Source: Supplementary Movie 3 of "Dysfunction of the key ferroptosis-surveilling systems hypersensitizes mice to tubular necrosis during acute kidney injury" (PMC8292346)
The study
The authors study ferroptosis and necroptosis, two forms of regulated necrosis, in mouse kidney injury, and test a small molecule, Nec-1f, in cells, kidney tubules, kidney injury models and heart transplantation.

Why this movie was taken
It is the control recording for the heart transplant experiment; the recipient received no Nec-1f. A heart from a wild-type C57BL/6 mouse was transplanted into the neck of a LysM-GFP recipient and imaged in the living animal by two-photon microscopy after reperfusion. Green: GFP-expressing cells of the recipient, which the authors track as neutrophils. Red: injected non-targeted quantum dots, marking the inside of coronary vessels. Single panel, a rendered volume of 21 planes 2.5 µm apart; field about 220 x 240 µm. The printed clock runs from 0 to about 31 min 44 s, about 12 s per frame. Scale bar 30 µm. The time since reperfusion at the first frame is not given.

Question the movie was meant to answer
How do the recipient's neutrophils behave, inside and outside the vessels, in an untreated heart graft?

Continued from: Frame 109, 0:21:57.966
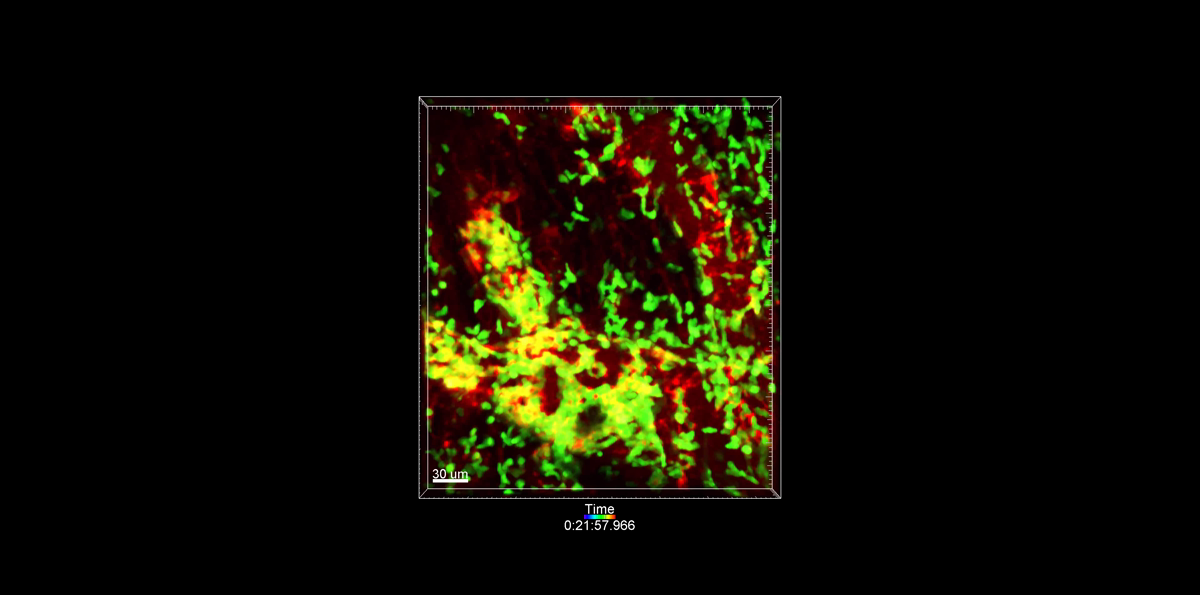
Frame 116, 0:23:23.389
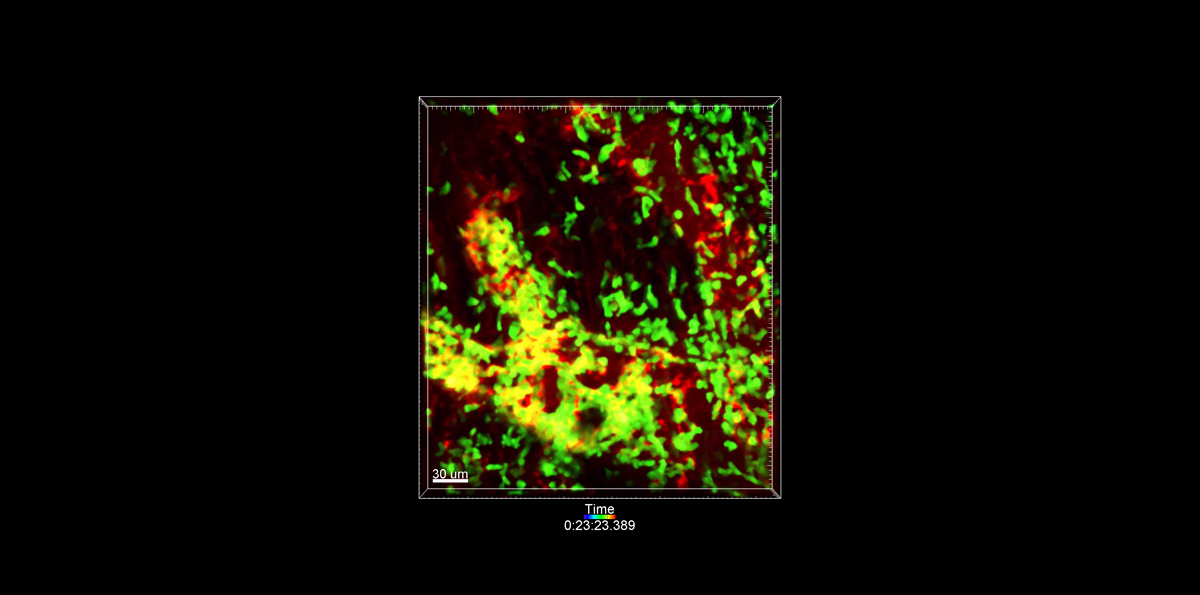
The neutrophils break up their file in the central muscle and regroup around a small core. Its lower links clear within about 50 s, while the upper cells draw into a ring about 20 µm across that lasts to the end. A narrow capillary or tissue gap could not easily hold such a ring, so I leaned too heavily on a single fixed path; cells at several depths may overlap here. The ring could be a small chemoattractant-driven cluster, but no trigger is visible.

Beside it, a blocky neutrophil elongates over about a minute, and neighbouring cells also become slender, roughly along the fibres, as expected of polarised crawling. In the lower network, the small ring opens again into a clump, exposing its tracer-lined rim, and the cluster's long lower-right tail breaks up. A short cell by the right-hand branch moves over to join a nearby clump. The dense clusters persist, so adhesion still retains the crowd while its edges rearrange. Wall crossing remains unresolved.

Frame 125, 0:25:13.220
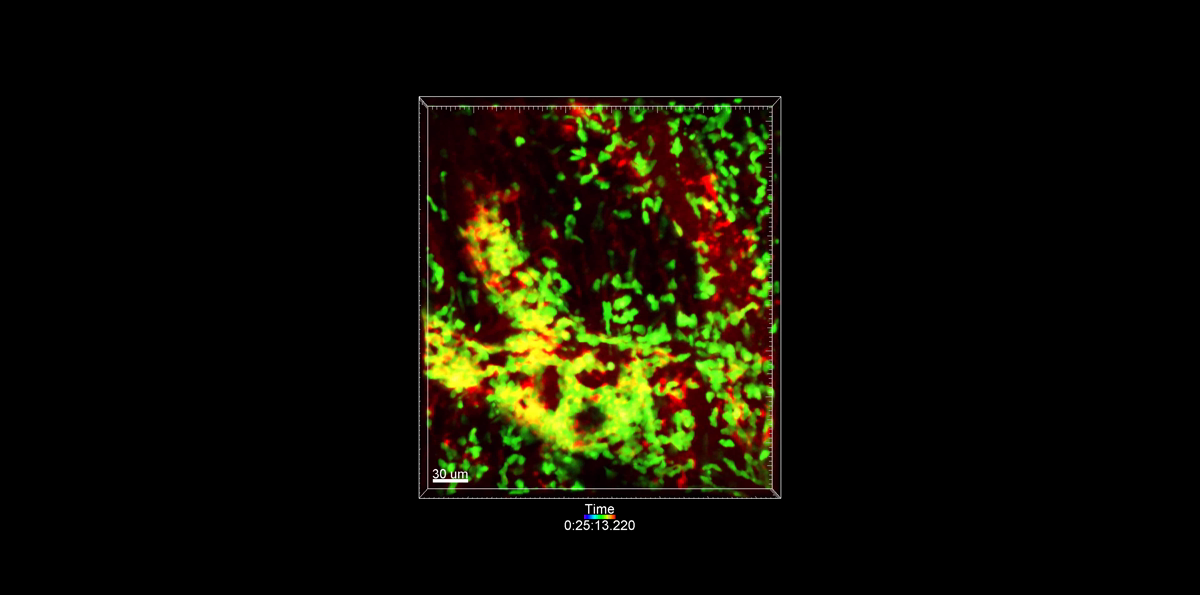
The neutrophils dissolve the small ring in the central muscle, so that gathering was brief and did not grow into a swarm. The ring has opened by about 24:00 and soon becomes a few short, separate cells beside a narrow chain pointing along the fibres toward the lower network. The slender neighbours also give way to compact cells nearer its edge, perhaps pausing after crawling. The change proceeds steadily from frame to frame, as active rearrangement would.

To the right of the lower network, a single round neutrophil is replaced by a small rosette within about a minute, which then joins the clump below. Short-range attractants or shared adhesive endothelium could cause this, though no injured target is visible. Neutrophils thin midway along the upper-left branch and expose tracer, while the main clusters and the round dark profile persist. Adhesion probably still retains most cells, and wall crossing remains unresolved.

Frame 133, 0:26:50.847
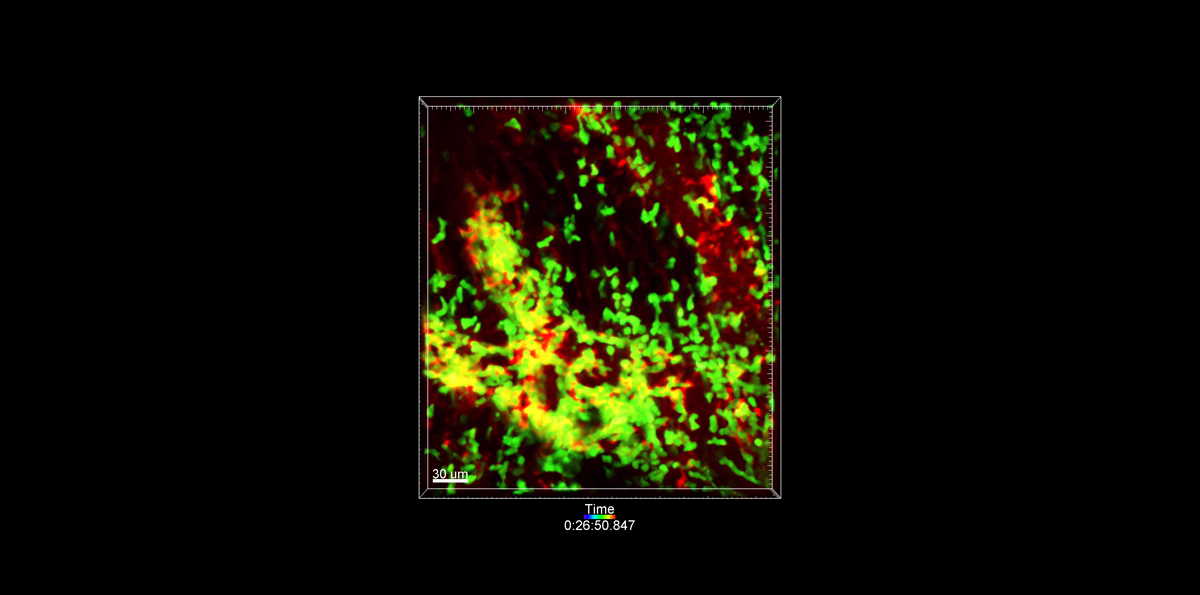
The neutrophils loosen at the edge of the lower network and stretch along nearby routes, while its core holds. The rosette to its right breaks into short, separate cells within about a minute, so it too was a passing contact and not the start of a swarm. Just above, a hooked neutrophil gives way to elongated bodies lying along the small tracer-filled branch. That branch, which I described as nearly cell-free, is therefore not excluded from traffic, and adhesion or crawling there probably varies with time.

A GFP signal appears near the middle of the round dark profile, brightens over about 40 s, then shifts sideways and joins the rim. It has no visible approach from the rim, so a cell rising from another depth is likelier than one entering a cardiomyocyte.

In the central muscle, the narrow chain shortens into compact cells, while neighbours extend a thin strand down to the network, probably several crawling cells in contact. Wall crossing remains unresolved.

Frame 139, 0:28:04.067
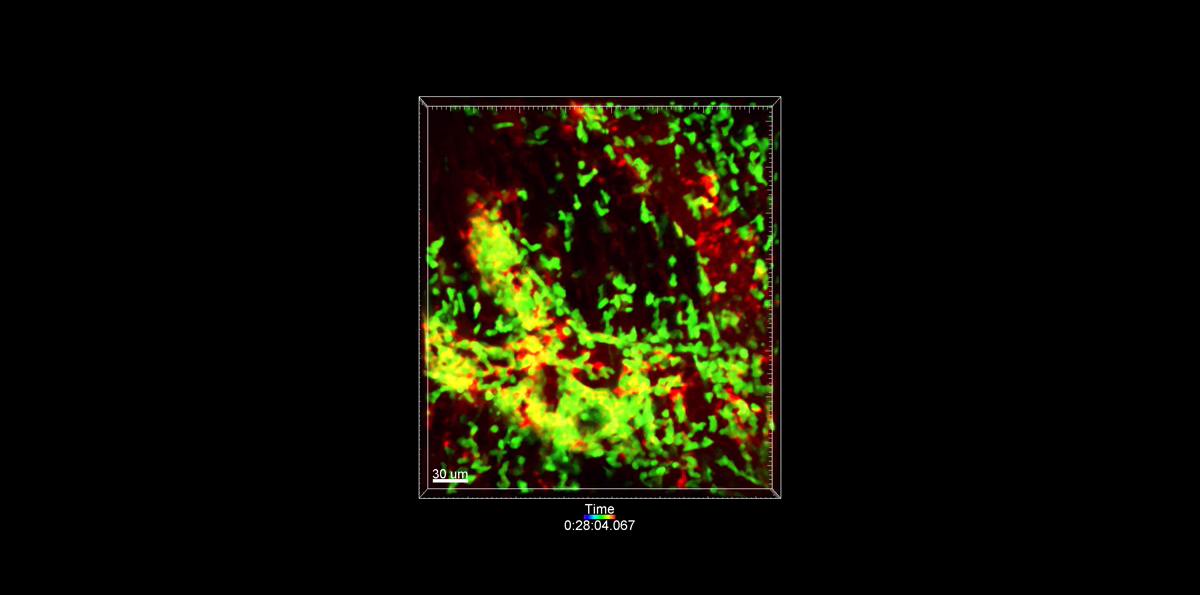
The neutrophils are crawling onto and along the coronary network, and one can be followed as it joins. Beside the upper-left branch, an elongated cell in the muscle bends and advances about 10 µm to the branch's flank in 73 s. That gradual approach at a typical crawling speed fits active migration, although contact in projection cannot show whether it came from a capillary or from tissue, or crossed a wall.

In the lower network, the clump inside the cell-free profile above the round dark one thins to a few slender cells and exposes tracer, so settling there was again reversible. The round dark profile gains a faint central GFP signal without a clear approach, probably from another depth.

In the central muscle, neutrophils bunch together while the row below breaks up, opening a gap above the network. Higher up, a hooked cell stretches along the fibres, as polarised crawling would predict. The main clusters persist, so local retention still outweighs release.

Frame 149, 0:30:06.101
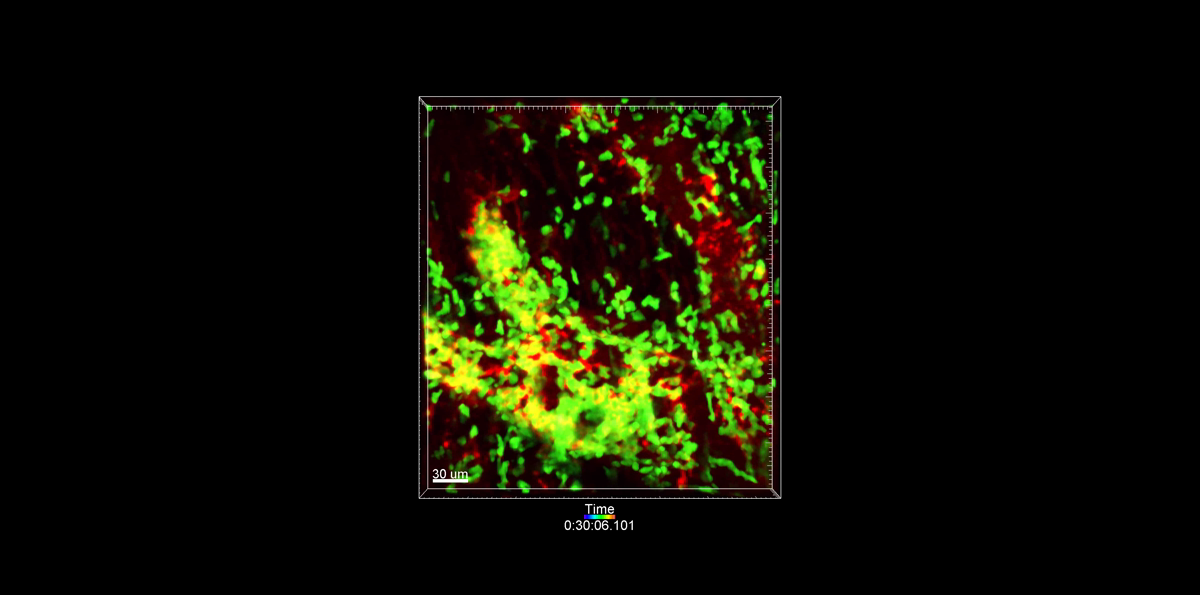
The neutrophils are packing into parts of the lower network while a strip to its right empties, so the crowd is redistributing locally rather than dispersing. The cell-free profile above the round dark one first opens slightly further, then in the last minute the dense border advances into it, and cells fill in beside the round profile and narrow its dark centre. That suggests adhesion and perhaps neutrophil-derived attractants still favour accumulation here. To the right, short scattered cells give way to a dark gap containing few elongated cells, beside a long, crowded column.

In the central muscle, the bunched neutrophils draw into a star-shaped group about 20 µm across within roughly 90 s. It then holds but does not grow, as expected of a small contact cluster, not an expanding swarm. Higher up, the hooked cell gives way to rounded bodies, perhaps a pause in crawling.

The upper-left branch keeps filling: its base gains cells and its middle remains densely covered. A little tracer shows where the very tip narrows, but the tip region as a whole does not empty. The faint central GFP signal in the round profile persists, still best explained by cells at another depth. Wall crossing remains unresolved.

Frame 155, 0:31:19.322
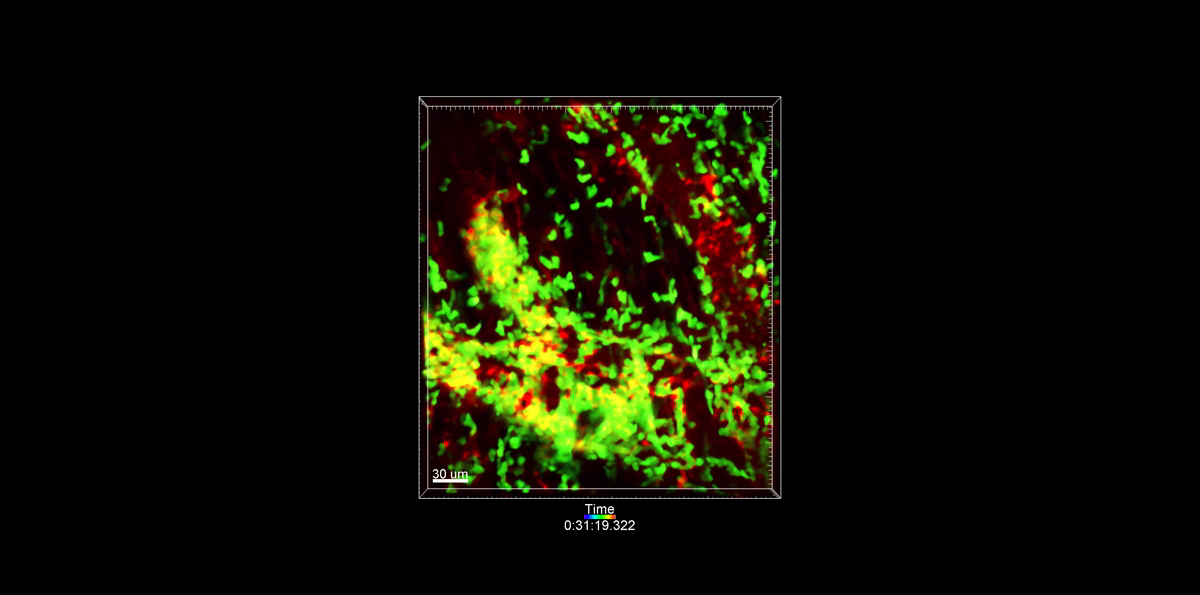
The neutrophils in the central muscle are polarising and moving apart, so the star-shaped group was another brief contact. It loosens over the last 40 s or so, while the blocky cell beside it draws out and touches a neighbour. Beside the base of the upper-left branch, a slender neutrophil descends steadily by roughly 15 µm in 73 s, a typical crawling speed, dimming as it goes, perhaps by moving deeper. Higher up, one cell or pair stretches into a very thin strand along the fibres; together with the faint tracer strands, that suggests squeezing through a capillary or tight tissue gap.

In the lower network, cells leave one small profile and another tracer-lined gap opens further down to the left, while neutrophils to the right line up along a tracer-filled edge. The tightening I described is therefore uneven. The main clusters persist, so adhesion probably still retains the crowd despite constant exchange. Wall crossing remains unresolved.

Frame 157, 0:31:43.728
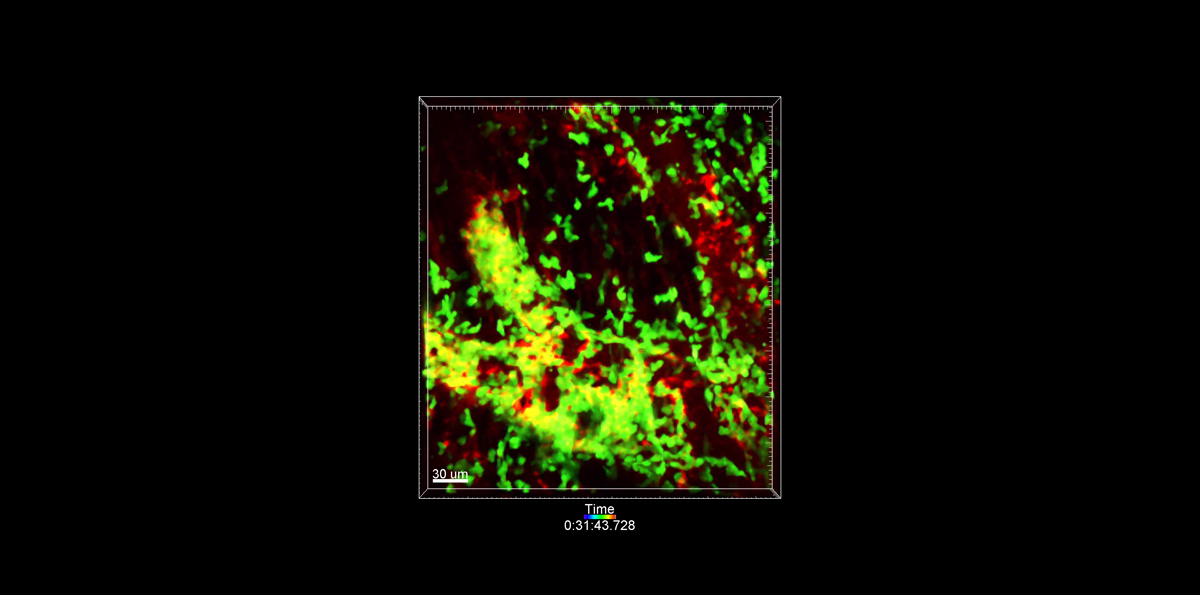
The neutrophils end the recording as they have behaved throughout, exchanging at the margins of crowds that hold. Over these 24 s cells pull back from the cell-free profile at the top of the lower network, exposing more of its tracer-lined right border. The column along the tracer-bright edge to the right of the network remains, loosening only toward its lower end. In the central muscle, a faint slender cell shortens into a rounded body near its lower end, and a hooked one flattens into a compact horizontal form, as expected of rear retraction and turning in crawling cells. On the left edge of the right-hand vessel, one elongated neutrophil still occupies the site it held near the start, as firm adhesion would predict.

The dense clusters and round dark profile persist, and the upper-left branch is clearly more covered than at the start. Because the first three minutes are shown twice, this amounts to about 28.5 minutes of graft time. The untreated graft therefore shows sustained, probably adhesion-based retention with net gain on some vessels, alongside active, locally directed crawling and only brief gatherings in the muscle. Many neutrophils probably lie outside vessels, but I could not confirm any wall crossing, and this recording alone cannot link their behaviour to necrotic cell death.

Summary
The recipient's neutrophils travel through the graft's perfused vessels, adhere and accumulate on some of them, and crawl locally there and in the muscle. The first three minutes are a repeat of 4:04–7:07, so the movie holds about 28.5 minutes of graft time, starting at 3:15. In the tracer-filled areas, cells pass within a single frame; at 3:52 one probably rolls about 70 µm along the right-hand vessel. On that vessel's left edge an elongated neutrophil holds the same site to the end. Between these extremes, neutrophils crawl at about 10–15 µm per minute, rounding, stretching and turning.

Accumulation is local. The lower network fills mainly between about 8 and 14 minutes; the upper-left branch keeps filling to the end. The right-hand branch thins by about 13 minutes, partly refills by about 23, then thins again. All signals brighten by about a fifth at 14:26–14:38 through a change in illumination or detection, which exaggerates the apparent thickening. In the muscle, files, rings and small groups form and dissolve between 17 and 31 minutes.

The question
The movie answers this partly. Inside vessels, neutrophils roll or flow past, stop at the wall, and gather in dense, slowly growing aggregates whose margins keep exchanging cells (3:52, 11:23, 20:08, 31:43). In the muscle, scattered cells crawl, pause and form brief contacts (20:08, 26:50). The large aggregates could be slow, swarm-like clusters, but no founding injury or directed inward rush is visible.

Inside and outside are not cleanly separated. Overlap in a 50 µm projection cannot place a cell in a lumen, and muscle cells may occupy poorly filled capillaries. No wall crossing was confirmed. In the companion Nec-1f recording, GFP covers only about 1% of the field or less, against roughly 30% here, and most cells line one large vessel. That agrees with reduced recruitment, but these are single recordings of different fields, with unknown times since reperfusion and possibly different settings.

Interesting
Fast passages are frequent early and, for the same open lumen area, less than half as frequent after about 15 minutes. They are almost absent from muscle. Fewer circulating neutrophils, slower local flow, or capture by the growing crowds could explain this. I am confident that cells pass, less so of the decline's cause. Faster line scans with labelled red cells would measure flow and rolling.

Accumulation differs between neighbouring vessels. In other heart grafts, neutrophils crawl and congregate mainly on larger coronary veins [PMC6901937], leave from veins and cluster in muscle [PMC7010807]. Vein identity, adhesion molecules or flow may differ here. I am fairly sure of the pattern, not its cause. Venous markers, ICAM-1 staining and integrin blockade would test it.

The tracer haze fades steadily, by about a fifth both before and after the brightness step, in muscle and lumen alike, while bright deposits on the right-hand vessel remain. Quantum dots may be clearing from plasma and sticking to, or entering, endothelium or phagocytes. Confidence is low, since bleaching would also dim the haze. Reinjecting tracer and staining for endothelium and macrophages would distinguish these.

